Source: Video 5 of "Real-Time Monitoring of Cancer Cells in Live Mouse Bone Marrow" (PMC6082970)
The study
The authors set up two-photon intravital imaging of bone marrow in live, anaesthetised mice, through a skull (calvarial) window or a femur graft placed in a dorsal skin chamber, to follow cancer cells given by tail-vein injection.

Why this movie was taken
It is a close-up view from 4D tracking of red-labelled Pan02 mouse cancer cells in bone marrow (the caption says Panc02-RFP; the figure legend says Pan02-CMPTX, a red label). Red marks cancer cells. Green is probably GFP-expressing myeloid cells of a CX3CR1-GFP or LysM-GFP mouse; which strain is not stated. Blue is probably second harmonic signal, which was recorded with green and red. The related figure concerns the femur graft model, but the caption does not name the window. Single panel; printed clock (hh:mm:ss) from 00:00:00 to 01:59:00, 120 frames, so about 1 min per frame. Scale bar 25 µm.

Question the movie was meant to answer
How do the red-labelled cancer cells behave over time in the bone marrow, in position, movement and shape, relative to the other cells there?

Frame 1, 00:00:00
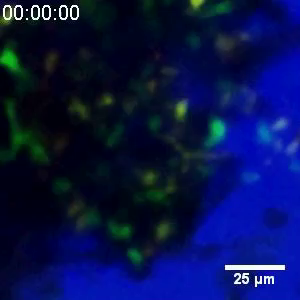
Bone marrow fills cavities in bone, where stromal cells and leaky sinusoids support blood-cell production and let cells in and out of the circulation. The collagen matrix, probably reported here by second harmonic signal, encloses a pocket of marrow, and a dark oval gap within it may be an osteocyte lacuna. The GFP cells are probably myeloid. Compact cells about 8–12 µm long, such as the one against the bone edge, could be monocytes or neutrophils, while the larger branched cell on the far side of the pocket looks more like a resident macrophage or dendritic cell.

The experiment asks whether Pan02 cells that arrived through the blood stay put, crawl or change shape among these neighbours. At the start, no large, purely red-labelled cell stands out. Instead, small, dim bodies carry red signal, many of them with GFP-channel signal too. Most are under 10 µm, small for intact Pan02 cells, so they may be thin optical slices, fragments, label taken up by phagocytes, or autofluorescent cells. A faint branched process runs between cells toward the bone, its owner unclear. Some bodies overlap the matrix signal, perhaps in marrow at a slightly different depth. One frame cannot show motility, so identity and movement remain open.

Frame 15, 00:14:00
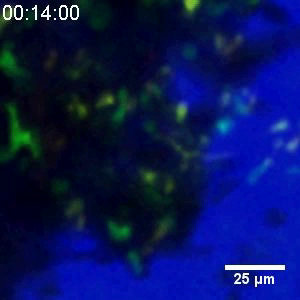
The GFP cells, probably myeloid, are changing shape and moving, while most red-signal bodies stay put. The GFP cell at the bone edge draws in its tapered tail and ends as a smaller, dimmer spot. This fits tail retraction by actomyosin, but the matrix signal also spreads inward along this edge, so slow depth drift may account for some of the loss. Within the region of matrix signal, one GFP cell shifts by 2 min and is gone by 5 min, having crawled out of the plane or been carried off. Another stretches between 9 and 12 min into a rod about 14 µm long, perhaps squeezing along a narrow channel.

The large branched cell reshapes its arms without leaving, supporting a resident phagocyte.

Bodies carrying both red and GFP-channel signal mostly hold position to within a few micrometres. They could be lodged cancer cells, but phagocytosed label or autofluorescent cells would also stay still. The faint branched process persists too.

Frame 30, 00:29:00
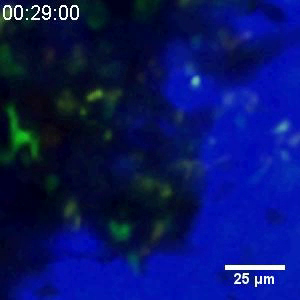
A small cell probably crawls in stop-and-go bursts from the bone margin to a knob of matrix. It is a faint spot near the branched process until 16 min, brightens, then passes along the marrow side of the bone to reach the mixed-signal body at the knob's margin by 19–20 min. Its fastest step is nearly 9 µm in one minute. It moves onto the knob by 22–23 min, barely shifts until 26 min, then advances another 5–6 µm by 29 min. If it is one cell throughout, the bursts are within a neutrophil's range: tumour-recruited neutrophils elsewhere average about 9 µm/min (PMC6603174). It is only 4–5 µm across and carries strong GFP-channel signal, so a myeloid cell, or part of one, fits better than an intact Pan02 cell.

Meanwhile the mixed-signal body at the margin fades in place and the branched process nearly disappears. The knob broadens at the same time, so tissue drift in depth explains these losses better than cell death. Across the pocket, several neighbouring bodies shift together by about 4–5 µm in one direction, so local tissue deformation or changing depth is likelier than crawling. The large branched cell stays anchored, as a resident phagocyte would.

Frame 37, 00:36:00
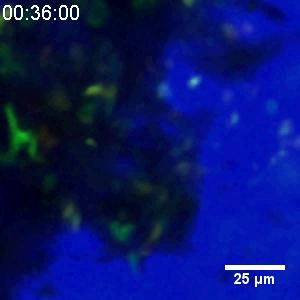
A very small mixed-signal body in the open marrow changes from still to moving. It holds position until about 31 min, then travels roughly 4 µm in the next minute, continues more slowly, and after 34 min turns to run at nearly 3 µm/min. The anchored branched cell beside it does not shift, so tissue drift cannot explain this path. At 3–4 µm across, it is probably a slice through a crawling leukocyte or a label-bearing granule inside one, more likely than a whole Pan02 cell.

At the knob of matrix, the compact, strongly GFP-positive cell pauses and only rocks and stretches slightly. A dimmer GFP body seems to part from it and skirt the knob to its marrow-facing margin, about 14 µm in 7 min, as a patrolling myeloid cell might. Most larger mixed-signal bodies stay put, which fits lodging or phagocyte residence but does not identify them as cancer cells.

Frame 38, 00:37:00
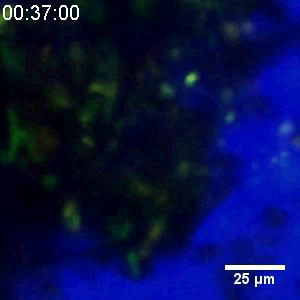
The marrow and bone have most likely shifted in depth relative to the imaging plane, and little of this minute's change is cell behaviour. The matrix signal withdraws by tens of micrometres and the knob almost vanishes, whereas osteoclasts need hours to days to remove that much bone. Tissue movement or refocusing would explain it.

The cells beside the former knob remain within about 2 µm of their earlier positions, now against open marrow. This supports the view that they lie in marrow near a sloping bone surface, not inside bone. The branched cell dims across its whole body, as a cell leaving focus would, so this is not evidence of arm retraction.

Beside it, a faint, mainly red-signal body now looks broader, roughly 10 µm across. It is a better Pan02 candidate than the mixed-signal bodies, though autofluorescence remains possible. The recently running small body barely moves, perhaps pausing, but the depth shift makes this step unreliable.

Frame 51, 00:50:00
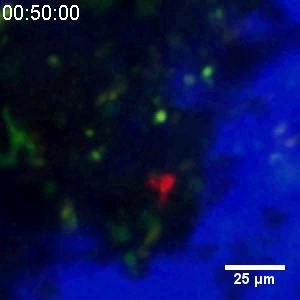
The first convincing Pan02 candidate enters the imaged marrow and behaves like a motile cell. Absent at 41 min, it shows as a faint trace at 42 min and is strongly red-labelled by 43 min, when it is drawn out to about 14 µm. It carries almost no GFP-channel signal. It forms in place inside the pocket, so it came from another depth by crawling or in blood flow. It shifts roughly 9–12 µm from 43–44 to 46 min, with a faint trailing tail, then stays within several micrometres, rounds up and extends arms by 50 min. This fits amoeboid migration giving way to local probing, probably driven by actin protrusion and actomyosin contraction. Steps of 4–7 µm/min are fast for a carcinoma cell but not unknown: metastatic mammary cells crawl amoeboidly in tumours with edges reaching 8 µm/min (PMC1159039). Passive transport, or a GFP-negative leukocyte carrying red label, remains possible.

A GFP cell, probably myeloid, leaves the bone margin, covers about 25 µm by 44 min, peaking near 7 µm/min, then nearly stops. The branched cell stays anchored, so bulk drift explains neither journey.

The faint red body beside it, my earlier Pan02 candidate, now looks more like autofluorescence or taken-up label.

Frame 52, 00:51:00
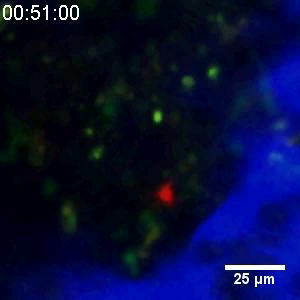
The Pan02 candidate probably pulls its body into one of its arms, but a shift in depth makes that reading less certain. At 50 min it had two arms. Now it is a compact, roughly triangular body about 8–10 µm across, centred some 4 µm away along the direction of the bone-facing lower arm, and the sideways arm is gone. Actomyosin contraction behind a favoured protrusion could produce this. Nearby GFP-positive cells shift only about 1–2.5 µm, in differing directions, so sideways drift alone does not explain the movement.

However, the matrix signal withdraws by well over 10 µm and the anchored branched cell dims throughout, as at 37 min, so a different slice of the same cell could also lack the arms. The Pan02 candidate's red label stays strong, suggesting that its body spans both depths. Faint GFP-channel streaks now show beside the retreated bone edge, probably cells revealed by the new plane.

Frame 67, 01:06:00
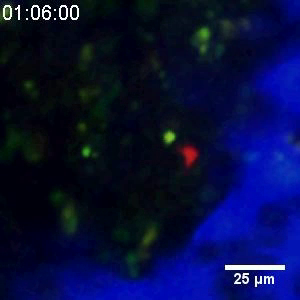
The Pan02 candidate is now crawling actively, turns repeatedly and runs into a GFP cell, probably myeloid. It travels about 11 µm by 54 min, doubles back closer to bone by 58 min, then covers about 16 µm by 61 min, including nearly 11 µm in one minute. The GFP cell, the same one that earlier left the bone margin, has meanwhile been shifting a few micrometres per minute and moves toward it. Their edges meet by 63 min and they overlap at 64 min. At 65 min the red-labelled body is drawn out to about 15 µm and shows on both sides of the GFP cell. By 66 min it is compact again and has gone about 16 µm toward bone in two minutes.

The elongated mixed-signal bodies near the bone move only a fraction of a micrometre per minute, so drift cannot explain this, and the reversals make steady blood flow unlikely. The changing shape fits amoeboid migration, with actomyosin contraction behind shifting protrusions. Steps average about 5 µm/min, a leukocyte-like pace also open to amoeboid cancer cells, so it does not settle the cell's identity.

The candidate may have squeezed past the GFP cell in contact or crossed at another depth; neither engulfment nor lasting adhesion is evident. The GFP cell ends with somewhat more red-channel signal, possibly transferred label or a change in focus.

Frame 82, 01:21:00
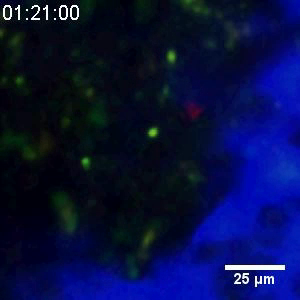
The Pan02 candidate remains motile, alternating near-pauses with bursts. It reshapes on the bone-facing side until about 71 min, travels roughly 15 µm by 74 min at up to 8 µm/min, ending within about 5 µm of the matrix, then slows and becomes compact. Between 76 and 78 min it turns inward and covers another 11 µm. The elongated bodies near the bone stay put, so the cell itself moved, and its turns suggest amoeboid searching, with cortical contractility probably alternating with new protrusions. A leukocyte or an amoeboid carcinoma cell could move this way. It dims at 71 min, recovers, and dims again by 81 min while nearby GFP cells stay bright, so it is probably moving in depth, not losing label or dying.

The GFP cell it met, probably myeloid, wanders locally and ends only about 7 µm from where it began. The two come within about 10 µm, centre to centre, at 79 min but separate again. The GFP cell's red-channel signal rises further until about 70 min, then falls back, weakening the idea of lastingly transferred label. A second GFP cell advances about 14 µm between 71 and 81 min, but neither visibly contacts the candidate.

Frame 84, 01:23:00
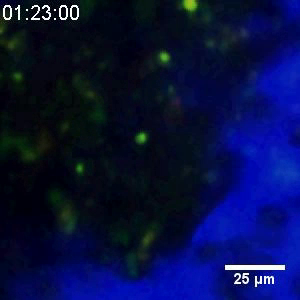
The Pan02 candidate keeps crawling inward from the bone while probably slipping out of the imaging plane. By 82 min it has moved about 6 µm and stretched into a dimmer body roughly 9 µm long. By 83 min it has turned and advanced another 3–4 µm, leaving only a faint smudge of red label. Nearby GFP cells stay bright, and the bone margin, its probable lacunae and the elongated bodies beside it hold position. Movement of the cell in depth therefore explains the loss better than tissue drift, and one minute is too short for bleaching or death to be likely. It ends close to a small, dim GFP body, but contact cannot be judged.

The compact GFP cells, probably myeloid, move independently. One in mid-marrow goes from about 2 to 4 µm/min, while another nearby lengthens and then rounds up, as in a protrusion–contraction cycle. A further bright GFP cell, also carrying red-channel signal, enters from marrow outside the field.

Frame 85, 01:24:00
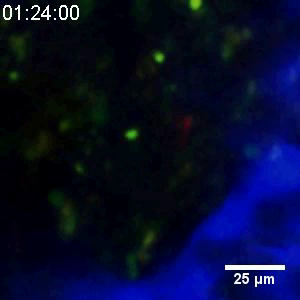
The Pan02 candidate was not lost: its red label is visible again, stronger than a minute ago, in a narrow body with a faint trailing extension, roughly 9–10 µm long overall. It lies about 9 µm back toward the bone. The imaged depth has shifted again, however. The matrix signal withdraws widely, exposing faint GFP-channel bodies along the bone, and the anchored branched cell dims, while the elongated bodies near the bone hold position laterally. The reappearance therefore supports the earlier view that the cell had slipped out of plane, not bled label or died. Part of its apparent jump may simply be a different slice through an elongated cell, so speed and reversal are uncertain.

The mid-marrow GFP cell, probably myeloid, continues at about 4 µm/min away from the candidate and elongates along its path, consistent with protrusion-led crawling. Two other bright GFP cells shift about 2 µm in opposite directions, which uniform sideways drift cannot explain.

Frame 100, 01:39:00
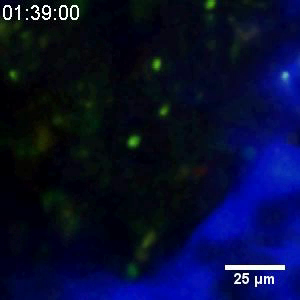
The Pan02 candidate turns inward, then crawls back toward the bone margin. It stretches to roughly 10 µm, then contracts and ends about 7 µm farther inward by 89 min. On the way it passes a small, dim GFP-positive body, overlapping it at 88 min and leaving it behind by 89 min, another brief encounter without visible attachment. It then reverses and covers roughly 13 µm by 92 min, about 10 µm of it between 90 and 91 min. From 94 min it shifts back and forth by 5–8 µm beside a stationary mixed-signal body, which could mean confinement or local probing. Contact is unproven. Its red label weakens while nearby GFP cells stay bright, most simply because the cell is leaving focus.

The mid-marrow GFP cell, probably myeloid, is the one the candidate met at 63–65 min. It runs another 11 µm in two minutes, peaking near 7 µm/min, pauses and dims, then returns at about 2 µm/min on average, ending near where it began. Its excursion looks like local patrolling rather than pursuit. A smaller GFP cell, clear by 88 min, lingers and then advances about 12 µm in the last three minutes. These unsynchronised stops and starts suggest that each cell controls its own motility, with protrusion and actomyosin contraction likely underneath.

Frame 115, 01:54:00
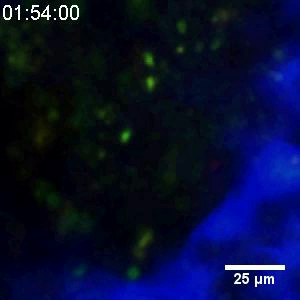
The Pan02 candidate remains in a small territory beside the bone, probably probing locally while staying near the edge of focus. It moves about 6 µm toward bone by 102 min and its red label strengthens, then it fades, lies a similar distance back inward by 109 min, and is bone-facing again by 114 min. The elongated bodies near the bone hold position, so sideways drift cannot explain this shuttling. Recovery of the label after dimming again argues against bleaching or death. Confinement by a vessel, matrix or adhesion is possible but unseen.

A smaller GFP cell, probably myeloid, travels about 17 µm between 102 and 114 min toward another, which rounds up, then elongates. They end roughly 10 µm apart without visible contact. A third moves away from the bone, then partly returns, like another local patroller. None converges on the candidate. Several small, dim GFP bodies appear deeper in the marrow around 112 min, either arriving cells or a slight depth change.

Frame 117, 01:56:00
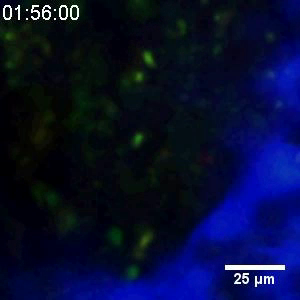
The Pan02 candidate turns inward again, continuing its local shuttling rather than settling at the bone. It moves about 4–5 µm into the marrow at a fairly even 2–2.5 µm/min, while the bone margin and elongated mixed-signal body hold position, so the cell itself probably crawled. Its red label stays dim, so its shape cannot be read.

A GFP cell, probably myeloid, becomes distinct near the bone, brightening as it advances about 6 µm in the last minute. It probably comes from the dim group of bodies deeper in the marrow, both crawling and rising into focus, and ends about 12 µm from the elongated body without contact.

The mid-marrow GFP cell moves about 5 µm toward bone, narrowing its gap to the candidate to nearly 30 µm, too brief an approach to indicate attraction. Of the bright pair, one barely moves while its partner crawls about 5–6 µm away from the bone, again suggesting independently controlled motility.

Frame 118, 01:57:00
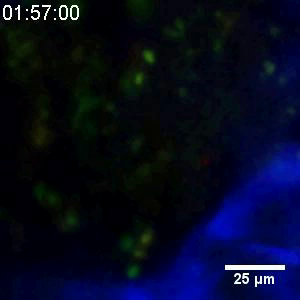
The marrow has probably shifted in depth again, so much of this minute's change is not cell behaviour. The matrix signal withdraws along the whole bone margin, far too fast for resorption, while small GFP-channel bodies brighten or appear in the nearby marrow. The mid-marrow GFP cell, probably myeloid, fades to a trace near its last position, most simply by leaving focus, so its approach to the Pan02 candidate can no longer be followed.

The candidate hardly moves, only about 1–1.5 µm. Its inward run has paused, and its red label is now concentrated in a smaller, clearer spot. That could be rounding up, but a different slice of the cell is equally likely.

The GFP cell near the bone does keep crawling: it advances another 5–6 µm, about the same pace as before, and ends roughly 7–8 µm from the centre of the elongated mixed-signal body. The GFP cell beside the bone barely moves, so sideways drift cannot explain this approach. Contact is not resolved. The bright pair shifts less than 1 µm.

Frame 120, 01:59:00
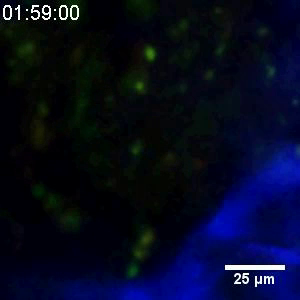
The Pan02 candidate resumes a small movement after a one-minute pause, shifting about 2 µm between 118 and 119 min, roughly inward from the bone. The bone margin holds position, so the cell or its visible slice probably moved. Its red label weakens again, most simply through leaving focus, so its shape stays unreadable.

The GFP cell, probably myeloid, that was approaching the elongated mixed-signal body is no longer distinct by 118 min. Another step at its earlier pace and heading would place it over that body's lower part, which now looks richer in GFP-channel signal. It probably overlaps the body, though it may have left the plane; neither contact nor engulfment is shown. The mid-marrow GFP cell brightens and shifts a few micrometres near where it faded, which supports its having left focus. One of the bright pair crawls about 3 µm from its partner, then slows.

Across the movie, one red-labelled cell moves in bursts and then probes in bone-facing marrow, meeting GFP cells briefly without lasting visible association. Its small visible size and leukocyte-like speed leave its Pan02 identity unproven, but do not exclude it.

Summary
Bone marrow combines a fixed framework with mobile blood cells: bone matrix, probably reported by second harmonic signal, encloses marrow where resident cells hold position and others crawl. Through 36 min, a branched GFP cell, probably a resident phagocyte, reshaped its arms without leaving, most mixed-signal bodies stayed put or shifted together with the tissue, and compact GFP cells, probably myeloid, crawled in bursts of up to about 9 µm/min. A strongly red-labelled cell, the Pan02 candidate, rose into view at 42–43 min. It extended arms by 50 min, then crawled with repeated reversals. It met a GFP cell at 63–65 min, drawing out to about 15 µm across it, and separated by 66 min. After 92 min it mostly shuttled in bone-facing marrow, about 10–19 µm from the matrix, dimming and recovering until 119 min, probably by moving through focus. GFP cells started and stopped independently, as expected if each controls its own actin protrusion and contraction; those molecules were not imaged. Matrix signal crept inward for many minutes, then retreated within one minute at 37, 51, 84 and 117 min. Slow tissue drift with stepwise refocusing would explain this and probably the branched cell's loss.

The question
The movie answers this partly. One red-labelled cell was motile and changed shape: about 14 µm long at 43 min, armed at 50 min, stretched at 65 min, usually about 7–10 µm long otherwise. Between 43 and 92 min its steps averaged about 5 µm/min and peaked near 10–11 µm/min, while a bone-side body moved about 0.3 µm/min, supporting true movement. It was displaced about 25 µm between 81 and 99 min, but only about 3 µm net between 99 and 119 min, with shuttling in between. It met a GFP cell at 63–65 min and overlapped a small GFP body at 88 min, leaving each within about a minute or two. Size and speed suit a leukocyte, but fast amoeboid carcinoma cells with rapid turns are known, with edges moving up to 8 µm/min (PMC1159039). Its near-absence of GFP signal argues against a GFP-positive phagocyte that took up label, as marrow granulocytes can do (PMC3625565), but not against a GFP-negative one. One candidate, seen in shifting depth, cannot establish how Pan02 cells generally behave.

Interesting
First, the red cell changed from wide-ranging to local movement in bone-facing marrow. It may have met adhesion, a vessel wall or a physical barrier; I am moderately sure of the change, though it was dim and near the edge of focus by then, and unsure of the cause. Volumetric tracking with labelled vessels, followed by integrin or CXCR4 blockade, would test this.

Second, the GFP cell that met the red cell carried more red-channel signal from 66 to about 72 min, then returned toward its earlier level. A focus change, or brief surface label, fits better than lasting uptake, with low confidence. Spectral imaging and an unlabelled-cell control would separate these.

Third, an elongated mixed-signal body and a neighbouring GFP cell stayed beside bone throughout, moving only several micrometres in two hours. They could be resident macrophages containing label or autofluorescent material. Their persistence is fairly certain, their identity is not. Uninjected controls and F4/80 or CD169 staining would help.

Fourth, GFP cells near each other moved independently. One, followed from the bone margin at about 36 min to the end, met the red cell, left it, then ran out and came back (84–99 min). This suggests local patrolling without a shared attractant, with moderate confidence because few cells were followed and focus shifted. Drift-corrected tracks compared with marrow lacking cancer cells, in a confirmed reporter strain, would test it.

